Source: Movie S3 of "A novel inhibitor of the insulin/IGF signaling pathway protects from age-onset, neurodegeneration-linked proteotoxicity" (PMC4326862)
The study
The authors test NT219, a small compound aimed at the insulin/IGF signalling pathway, in human cells and in C. elegans, including worms that make aggregation-prone proteins linked to human neurodegenerative disease.

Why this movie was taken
It is one of four movies that go with a crawling-speed measurement. The worms express a stretch of 35 glutamines fused to yellow fluorescent protein (polyQ35-YFP) in their body wall muscles. They were grown on control (empty vector) bacteria, treated with NT219 from day 1 of adulthood, and filmed at day 11 of adulthood. The companion movies show day 11 polyQ0-YFP worms (untreated), and polyQ35-YFP worms given vehicle or daf-2 RNAi. Single panel, 60 frames, 640 by 480 pixels; worms appear dark on a white background and no fluorescence colour is shown. The black block at the right edge is not explained. Frame interval and scale are not given. The file number (sd4) differs from the movie number; the identification follows the supplied caption.

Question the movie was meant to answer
How, and how much, do polyQ35-YFP worms of this age move after this treatment?

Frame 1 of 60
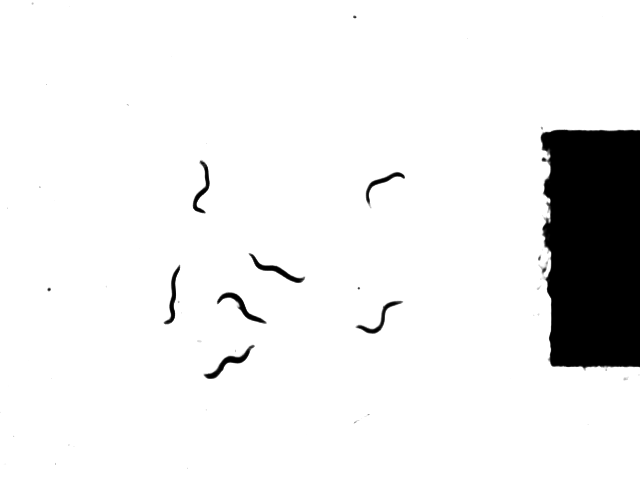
Seven adult worms lie on the plate, each a muscle-driven crawler whose speed serves as a readout of protein damage in its own body wall muscle. In C. elegans generally, 95 such muscle cells run in four strips beneath the cuticle. Cholinergic motor neurons contract one side while GABAergic neurons relax the other, and the bends travel along a pressurised body that pushes against the agar.

Here those muscle cells carry polyQ35-YFP, which in other work stays largely soluble in young adults, then aggregates with age as protein quality control declines, and motility falls. Lowering insulin/IGF signalling through DAF-2 frees DAF-16 and, with HSF-1, supports chaperones and clearance. The experiment asks whether NT219, aimed at this pathway, leaves day 11 muscle able to drive crawling.

Most of the worms hold alternating dorsal and ventral bends, and the lowest one in the central cluster shows several along its length, so their muscle can still shape the body, or at least hold a shape. The straighter worm at the cluster's edge has shallow bends, perhaps from weaker contraction or a pause. A single posture cannot show propagating waves, and without fluorescence these silhouettes say nothing about aggregate load.

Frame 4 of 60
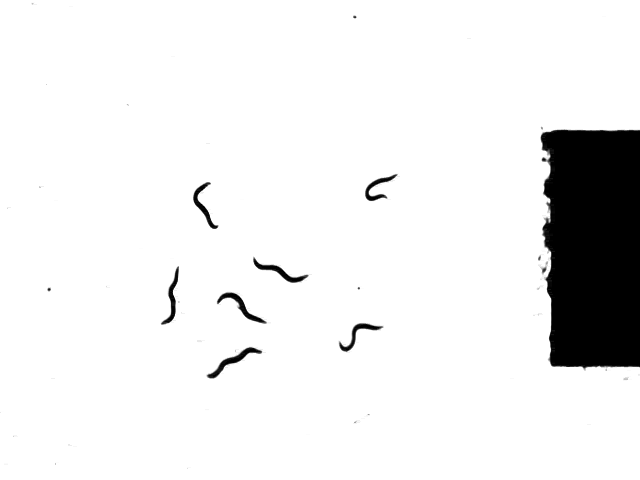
The motor circuit and muscle are producing working crawling waves in some of these worms, but performance differs sharply between siblings. The two fastest, one above the central cluster and one below the most distant worm, advance by roughly a third to half a body length. In the upper one, the deep bend that began near its leading end stays almost fixed on the agar while the body slides through it, so contraction is being relayed along the body and converted to thrust with little slip. The distant worm curls one end into a hook as the other end draws in, a deep turn that needs strong one-sided shortening.

Most of the cluster lags. The lowest and uppermost worms creep only slightly, and the straighter worm deepens its bends almost in place, so its earlier shallow posture was not a fixed inability to bend. The middle worm does not move. It may be resting or impaired; uneven aggregate damage or ageing could explain the spread, but aggregates are not visible here.

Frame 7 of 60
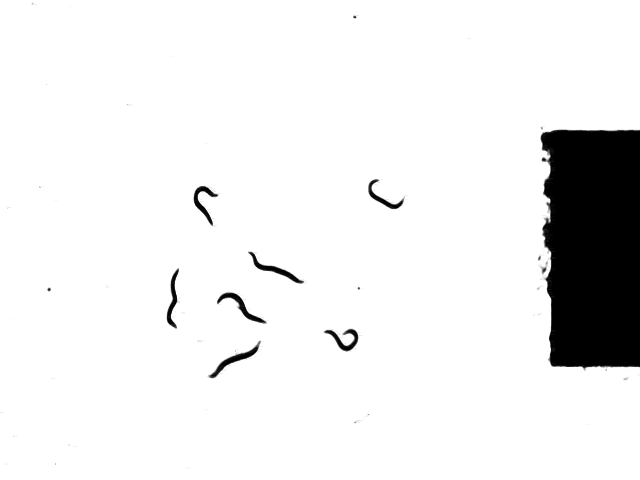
The worms' spread now looks less like fixed strength and more like how often, how fully and in which direction each one engages a travelling wave. The distant worm completes its turn: the hooked end extends back the opposite way while the rest of the body slides around the same bend, then progress slows. The worm below it first threads through a bend anchored on the agar, then partly backs out as its other end coils almost into a loop, so it too changes direction, though head and tail cannot be told apart here. Its muscle can therefore still shorten strongly on one side. The worm above the cluster also switches: its slide toward its lower end stalls, its upper end curls over into a tight hook, and that end then starts to lead as the lower end is drawn up. The motor circuit can evidently launch waves from either end.

The uppermost cluster worm flattens its lower half while its other end creeps out slightly. The lowest and straighter worms mainly swing one end from side to side with little advance. Local bending works there, but it is poorly converted to thrust, whether from low drive or weakened muscle. The middle worm remains still.

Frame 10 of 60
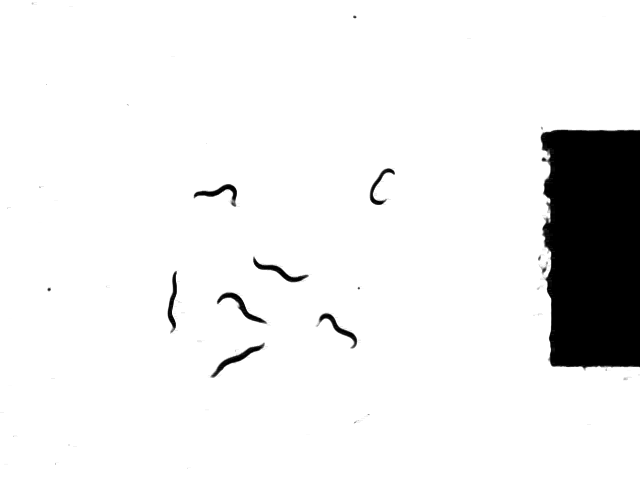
The three worms outside the central cluster each reorient and then crawl off, which requires deep one-sided contraction that hands over smoothly to a travelling wave. The worm below the distant one closes its coil almost completely. Its coiled end then slides past its own other end and straightens out toward the cluster, with the rest following round. The worm thus ends up travelling much as it did in the first frames, but with the opposite end in front. This resembles an omega turn, a steep head bend that in other work restarts forward movement, most often after a long reversal (PMC3614513). If so, the new leading end is probably the head and the first run was itself the reversal.

The worm above the cluster keeps going upper end first, drawing its trailing half round a bend nearly fixed on the agar for roughly half a body length, then hooks its leading end. The distant worm swaps ends: it draws back the end that had led its turn and pushes the other one out by a little under half a body length.

Inside the cluster, the uppermost worm passes a bend along its body but gains little ground. The straighter and lowest worms mostly swing their ends. The middle worm again holds its posture. Contractile capacity is thus clearly preserved in some siblings, but without the companion movies this cannot be credited to NT219.

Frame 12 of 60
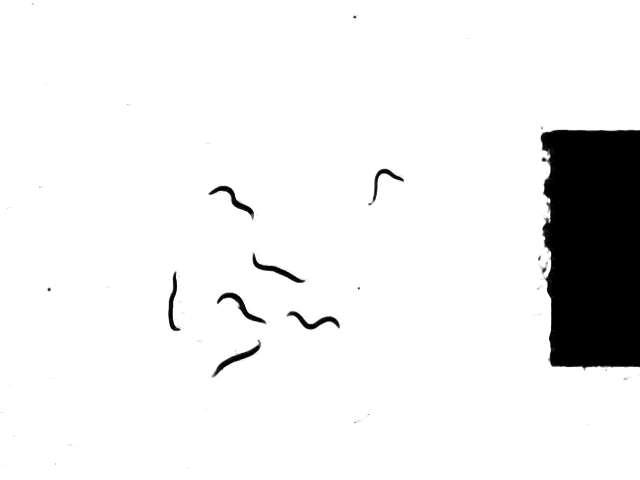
The three outer worms are now running, and their body wall muscle relays each bend down the body with little slip. In the worm that had just made the omega-like turn, the bend that sat just behind its leading end stays almost fixed on the agar while the body slides through it, until it lies in the trailing half. That is roughly half a body length in two frames, with fresh bends formed ahead. The worm above the cluster does the same more slowly. The distant worm pushes out its leading end while its trailing part uncurls and follows, ending in a fine tip. Since it swapped ends a few frames ago, this run may be either forward or backward.

Three cluster worms still only flex their ends: the straighter one hooks its lower end, the lowest hooks its upper end, and the uppermost flattens a bend almost in place. In other work, the frailest ageing C. elegans lose body movement while still moving head or tail (PMC5770877), so these may be frailer siblings, although low drive would look similar. The middle worm remains still.

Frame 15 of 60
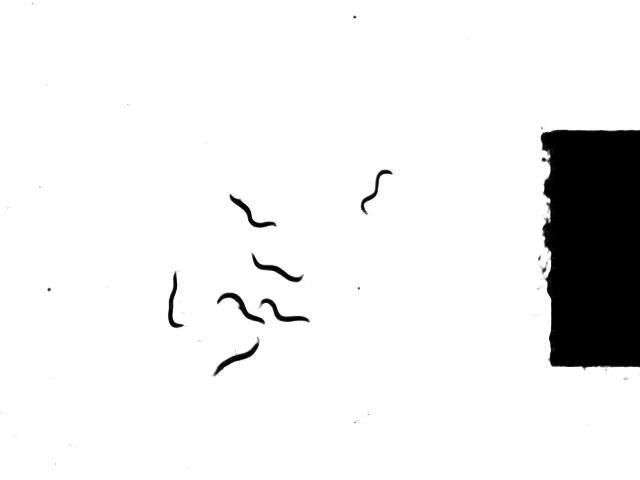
The three mobile worms keep relaying bends, while the other four still gain no ground. The worm above the cluster travels about a third to half a body length, sweeping its leading end sideways to form a bend that then stays nearly fixed on the agar as the body follows round it. The worm that had turned covers roughly half a body length and alternates bends at its leading end, bringing it almost against the middle worm, which does not visibly respond.

The distant worm swaps ends a second time and slides back toward its fine-tipped end, which swings out and hooks. The intervening run, about half a body length, may therefore have been a reversal.

The uppermost cluster worm edges out and back and finally hooks its other end, while the lowest repeatedly straightens and re-bends one tip and the straighter worm barely flexes. Their muscle can still contract locally, but no sustained wave carries the body. Whether weak drive, ageing or aggregate damage limits them remains unresolved.

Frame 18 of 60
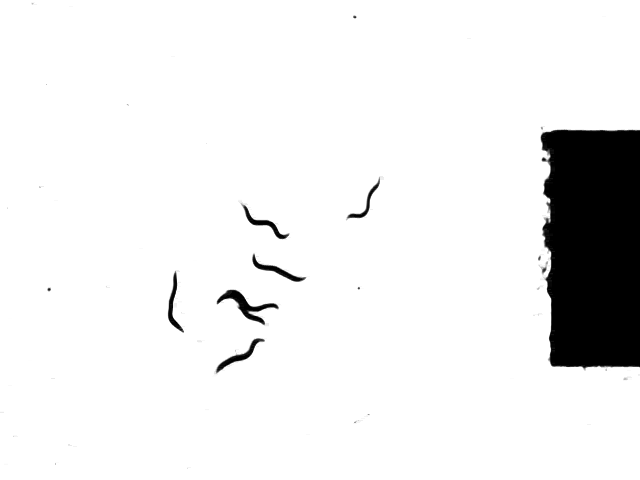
The worm that made the omega-like turn keeps its wave going through contact. It meets the middle worm, then threads along its flank until the two bodies largely overlap, advancing about half a body length while its trailing half still bends. Its leading half follows the other's contour, as if the stationary body were guiding it. The middle worm keeps its posture. In healthy C. elegans, touch receptor neurons can trigger a reversal or speed up, so this favours impairment over simple rest, although such gliding contact may be a weak stimulus.

The worm above the cluster advances mainly at the start, then slows as its leading end swings. The distant worm keeps travelling the same way and now trails a tapered end too, so taper does not tell its head from its tail. The end in front is more likely the head, though a long reversal remains possible.

The lowest worm sweeps its upper tip across and creeps slightly after it. The straighter and uppermost cluster worms mainly unhook one end, so local flexing still yields little thrust.

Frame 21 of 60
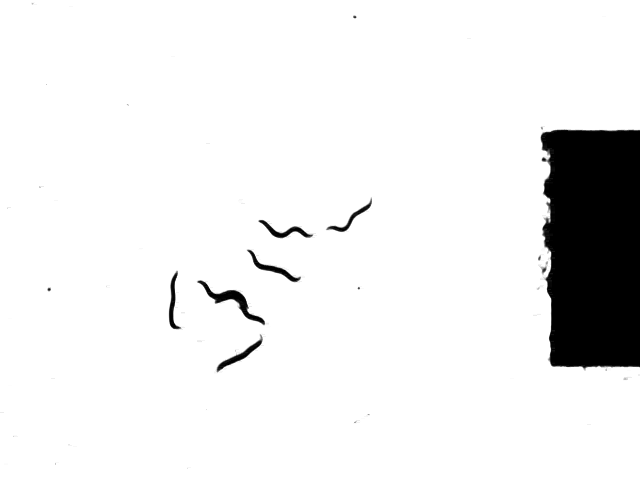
The worm that met the middle worm keeps its wave running while sliding along its neighbour's body. Its leading end emerges beyond the far tip and swings away into a new bend while its trailing half is drawn into the overlap, about half a body length in all. Its muscle thus sustains thrust through prolonged contact. The middle worm's exposed ends do not shift even though contact now spans most of its length, which strengthens the case for impaired movement or touch response, though gliding may still be too gentle to provoke escape.

The worm above the cluster resumes a run, sliding through a bend nearly fixed on the agar. The distant worm approaches it, its leading tip swinging from side to side as a foraging head would; this sustained course makes a long reversal less likely.

The uppermost cluster worm creeps slightly as it flicks its rear tip. The lowest unbends its upper end and the straighter worm hooks its lower end, but neither gains ground, so the split between runners and flexers persists.

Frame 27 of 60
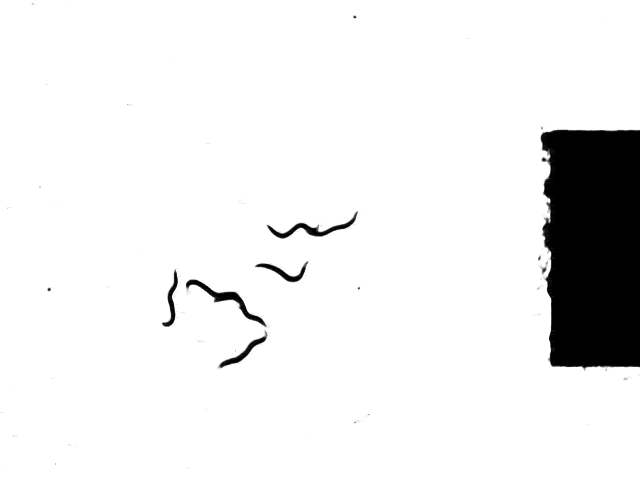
Contact now coincides with a halt in crawling, so speed here depends on more than contractile strength. The distant worm advances about a third of a body length until its leading tip meets the worm above the cluster, then stops. That worm draws back slightly while a gap of over a tenth of a body length still separates them, so touch is unlikely to have set off its retreat; a spontaneous switch fits better. Once in contact it slides the other way along its neighbour, passing a bend as it moves, which resumes its earlier direction of travel.

The former runner extends its leading end only about a fifth of a body length, sweeping it back and forth while its rear stays in the overlap. Surface-film adhesion, touch or a pause could slow it. The middle worm stays still.

The lowest worm passes a bend from its upper tip into its body and creeps slightly, so a wave can travel there too. The straighter worm reverses its lower hook, showing that opposing muscle still works. The uppermost cluster worm flexes once, then holds.

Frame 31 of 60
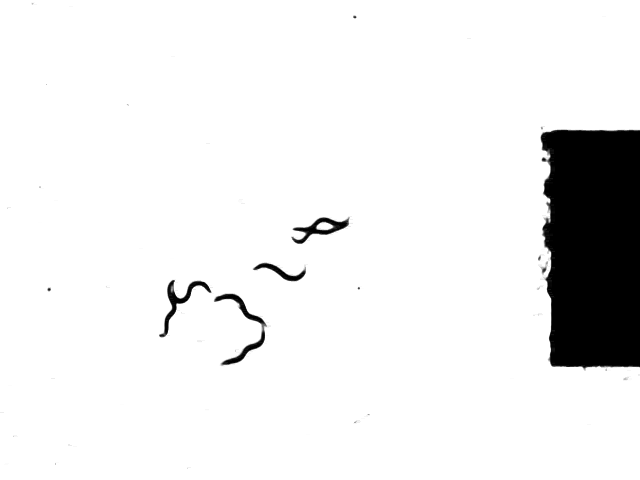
Contact does not hold these mobile worms, so the earlier halt was a pause rather than lost drive. The two that met, the distant worm and the one above the cluster, slide past each other lengthwise. One arches over its neighbour before rejoining it, and they now lie largely side by side, each still relaying bends.

The former runner pulls fully out of its overlap with the middle worm by about half a body length, so surface-film adhesion, if present, did not overpower its muscle. The uncovered middle worm has kept its shape except that it lies very slightly straighter, its ends about a twentieth farther apart. It was probably dragged passively by the departing runner.

The runner hooks its leading end into the straighter worm's flank. From about that contact the straighter worm slips away from its upper end by roughly a sixth of its length, reshaping its lower bend. Touch neurons may have triggered this, or the runner may have pushed it; either way, "flexer" is not a fixed state. The lowest worm extends its upper tip to the middle worm with little net progress, and the uppermost cluster worm flexes only late.

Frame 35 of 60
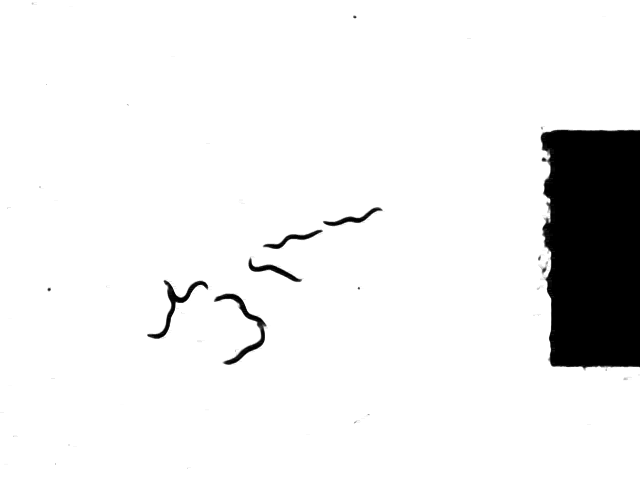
The two worms that met finish passing each other, so their motor circuits keep the body waves running through and out of prolonged contact. Each advances about half a body length in opposite directions until they separate nearly end to end. If each kept its course through the overlap, the distant worm now lies nearer the cluster and its neighbour has moved outward. Their bends are shallow, yet thrust is good, since little body movement is lost to sideways slip.

The former runner gains almost nothing while pressed against the straighter worm, so contact does not affect mobile worms uniformly. The free tip of this pair still swings, but its owner is unclear. The straighter worm mainly sweeps and bends its lower end outward, with its retreat largely over.

The uppermost cluster worm hooks one end and straightens the other while creeping about a tenth of its length, a weakly propulsive response. The lowest worm barely shifts; the middle one remains still.

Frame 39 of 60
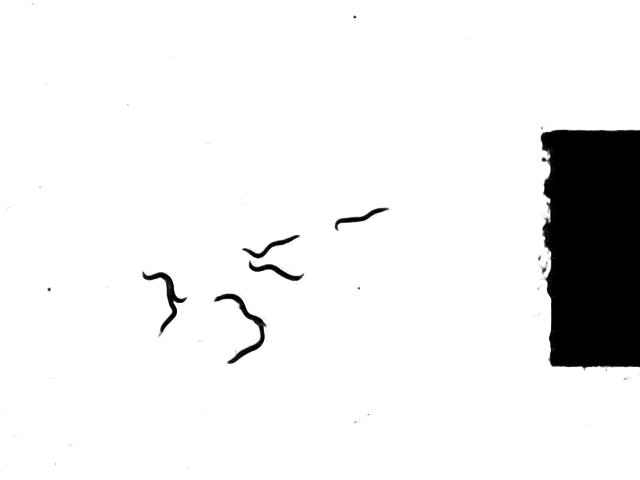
The former runner's motor circuit restarts its crawling wave, so frame 35's stall against the straighter worm was a pause, not lost muscle power. Its trailing arm shortens through the contact bend just as the upper free tip lengthens and curls away, together about 40% of a body length. That coupling suggests the previously unassigned tip is the runner's leading end, although the overlapping silhouettes leave some doubt. The straighter worm mainly swings its lower end inward.

The worm approaching the cluster advances about a third of a body length. Its leading tip bends down almost to the uppermost cluster worm, then swings away, through either foraging movement or touch avoidance. The uppermost worm curls its far end with almost no travel. The outward-moving worm gains about a fifth of a body length early, sweeps its leading end, then slips back by about a tenth as its rear pushes out into a hook, perhaps the start of a reversal.

The lowest worm barely flexes and the middle one stays still. Mobile worms thus alternate runs and pauses, so average speed mixes drive with muscle capacity.

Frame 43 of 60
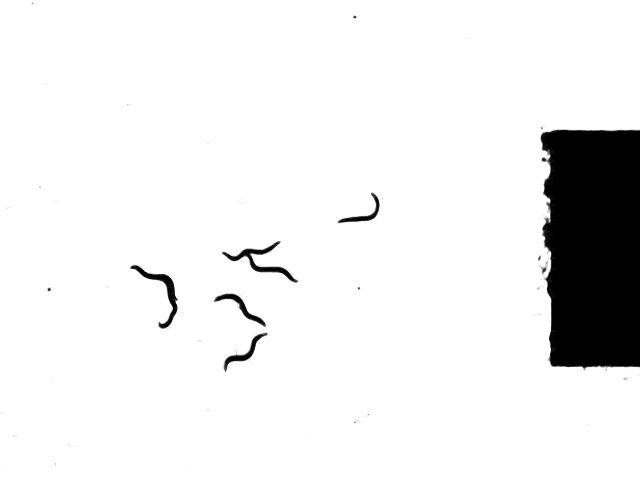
The lowest worm, until now a slow creeper that mostly flexed, produces a propulsive wave and breaks contact with the middle worm. It barely moves at first, then its lower end pushes out into a fresh bend and its upper tip pulls clear, a late lower-end-first shift of roughly a fifth of a body length. Its muscle can evidently drive faster travel than it had shown, so low or intermittent drive probably contributed to its slowness. The middle worm holds its posture even as the other slides off.

The former runner keeps advancing: its upper tip moves outward while its trailing arm is drawn almost wholly into line with the straighter worm, strengthening the view that this tip leads. The straighter worm only hooks its lower end.

The worm entering the cluster travels steadily about a third of a body length, undeterred as the uppermost cluster worm extends a tip into contact with it. The outward worm's rear straightens back into line, so its backward slip was brief; its leading end then curls into a deep hook while the rear stays nearly fixed, perhaps a reorientation.

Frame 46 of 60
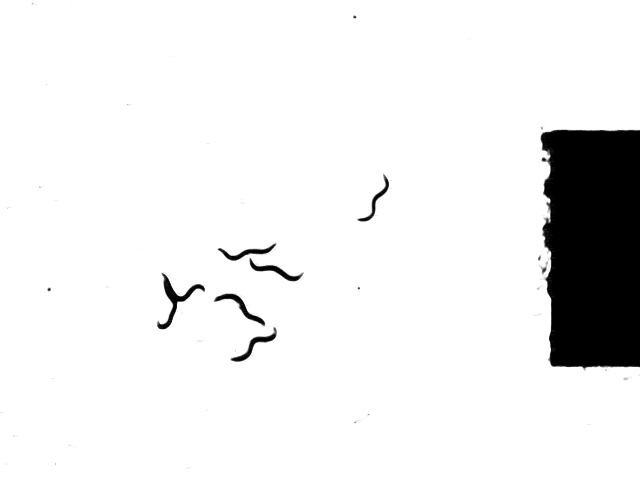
The former runner reverses its direction of slide along the straighter worm, showing that its motor circuit can send waves either way. Its upper arm shortens by roughly half a body length as an arm emerges from the opposite flank, slowly at first, then uncurling quickly, while the lower hook stays put. This coupling supports one worm sliding through the contact. It may be backing up or resuming forward travel after a reversal, so my view that the upper tip leads is now uncertain.

The outward worm's hook was a reorientation. Its leading end unbends, swings from side to side and draws the rear along by about a third of a body length. The lowest worm switches direction after backing off from the middle worm: its upper tip now sweeps ahead while its lower end follows by about a fifth of a body length. Moving both ways within a few frames strengthens the case for intermittent drive.

The worm entering the cluster nearly pauses, and the uppermost cluster worm creeps away until contact breaks, perhaps through touch avoidance. The middle worm remains still.

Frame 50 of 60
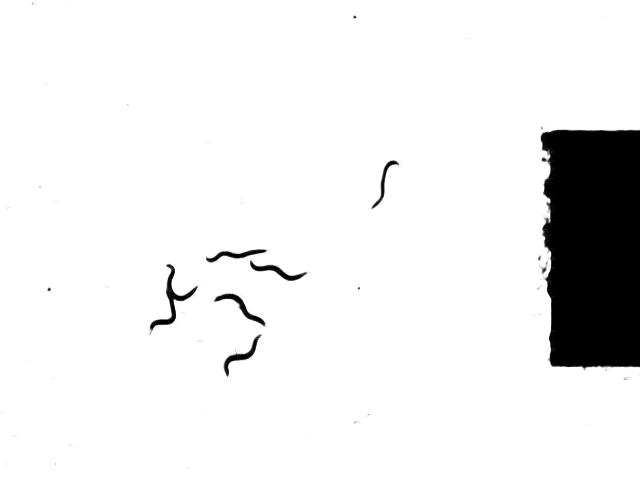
The lowest worm's motor circuit switches its wave direction, and the worm crawls away from the middle worm. Its upper tip first sweeps outward, then flattens and draws in as the lower end hooks and extends, carrying the body about a quarter of its length lower-end first. A worm that long seemed a weak flexer can therefore propel itself both ways, strengthening the case for intermittent drive over lost contractility.

The former runner also seems to switch again. Its side arm shortens while the upper arm lengthens, thins and curls, consistent with it sliding back upward as the straighter worm slips out of the overlap toward its own lower, extending end. Frame 46's slide was thus probably a brief reversal with the upper tip as head, though overlap hides who moves.

The outward worm runs about a third of a body length, mostly early, then hooks its leading end. The worm entering the cluster resumes with a fifth. The uppermost cluster worm barely unhooks its far tip, and the middle worm remains still.

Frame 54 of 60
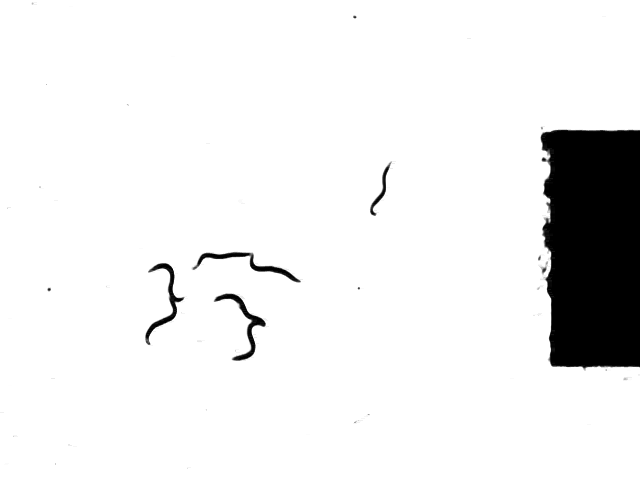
The lowest worm's motor circuit switches back to upper-end-first crawling, adding to the evidence for intermittent drive. Its upper tip first hooks sharply, then swings out and pushes into the middle worm's lower end, drawing its own rear along by roughly a third of a body length. The middle worm again gives no visible response to renewed contact.

The outward worm extends its leading end briefly, then backs up by about a third of a body length, its former rear hooking as it leads. Its muscle thus supports waves in both directions.

The former runner lengthens outward at its upper tip as its side arm almost vanishes, favouring upper-end-first travel. The arm then re-emerges slightly, perhaps another reversal, though overlap leaves this uncertain.

The worm entering the cluster advances about a fifth of a body length, bending its leading tip down. The uppermost cluster worm sweeps its far end and extends its near tip to touch that worm's trailing end, creeping only slightly.

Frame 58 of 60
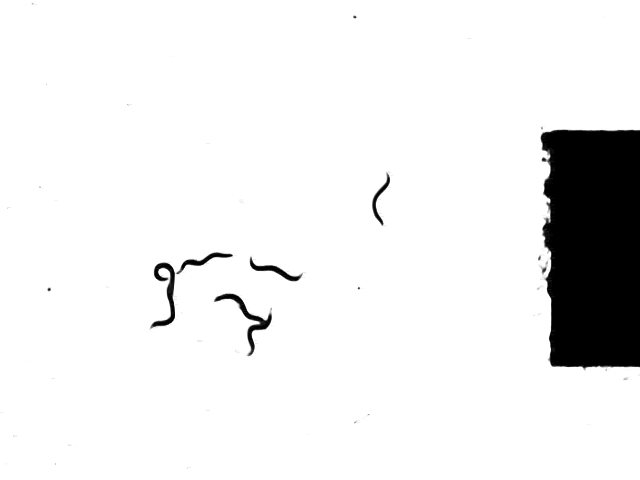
The former runner's motor circuit seems to complete its return to upper-end-first travel, with strong, sustained one-sided contraction at that end. The side arm is drawn into the overlap and vanishes as the upper tip curls into an almost closed loop, so the re-emergence at frame 54 was at most a brief reversal. The loop may be the start of a reorienting turn, but no exit is visible yet. The straighter worm's lower end also draws in, although overlap hides which body drives this.

The worm entering the cluster advances about a third of a body length, sweeping its leading tip and reaching the loop; it breaks contact with the uppermost worm, which only hooks its far end. The lowest worm's upper tip appears to push beyond the middle worm and swing upward while its rear follows, supporting continued upper-end-first crawling. The middle worm's exposed body stays still. The outward worm continues its reversed course by about a fifth of its length, so both directions remain available to its muscle.

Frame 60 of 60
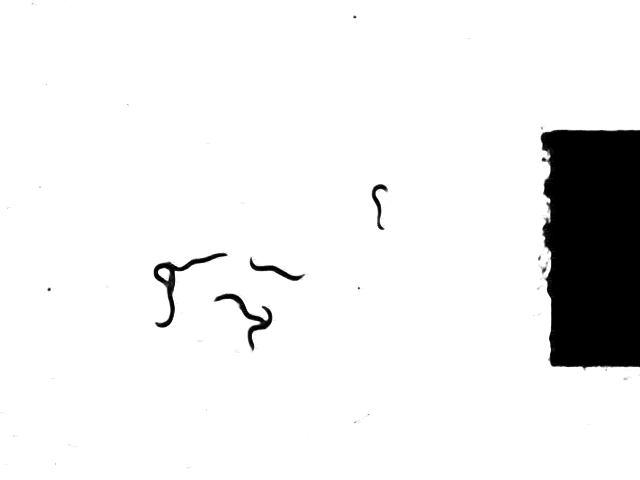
The former runner's muscle sustains strong one-sided shortening as its leading end slides round the loop and meets the overlapping bodies, closing it. This fits a deep reorienting turn, but the movie ends before any exit. The straighter worm's lower end also curls in, and overlap still hides which body drives that.

The worm entering the cluster slows, advancing about a tenth of its length and flattening its bends as it touches the loop. The lowest worm curls its upper tip into a hook while its rear follows slightly. The outward worm hooks its upper end but barely travels, perhaps beginning a turn after its reversal.

The uppermost worm barely moves, and the middle one has shown no movement of its own, only the slight drag as a neighbour slid off it, so death is as possible as the impairment I favoured. Overall, several day 11 siblings retain propulsive waves, reversals and deep turns, but speed varies widely and in bouts. In the companion vehicle movie only one of seven polyQ35 worms travels, so NT219 may have preserved crawling, but seven worms per movie cannot establish that.

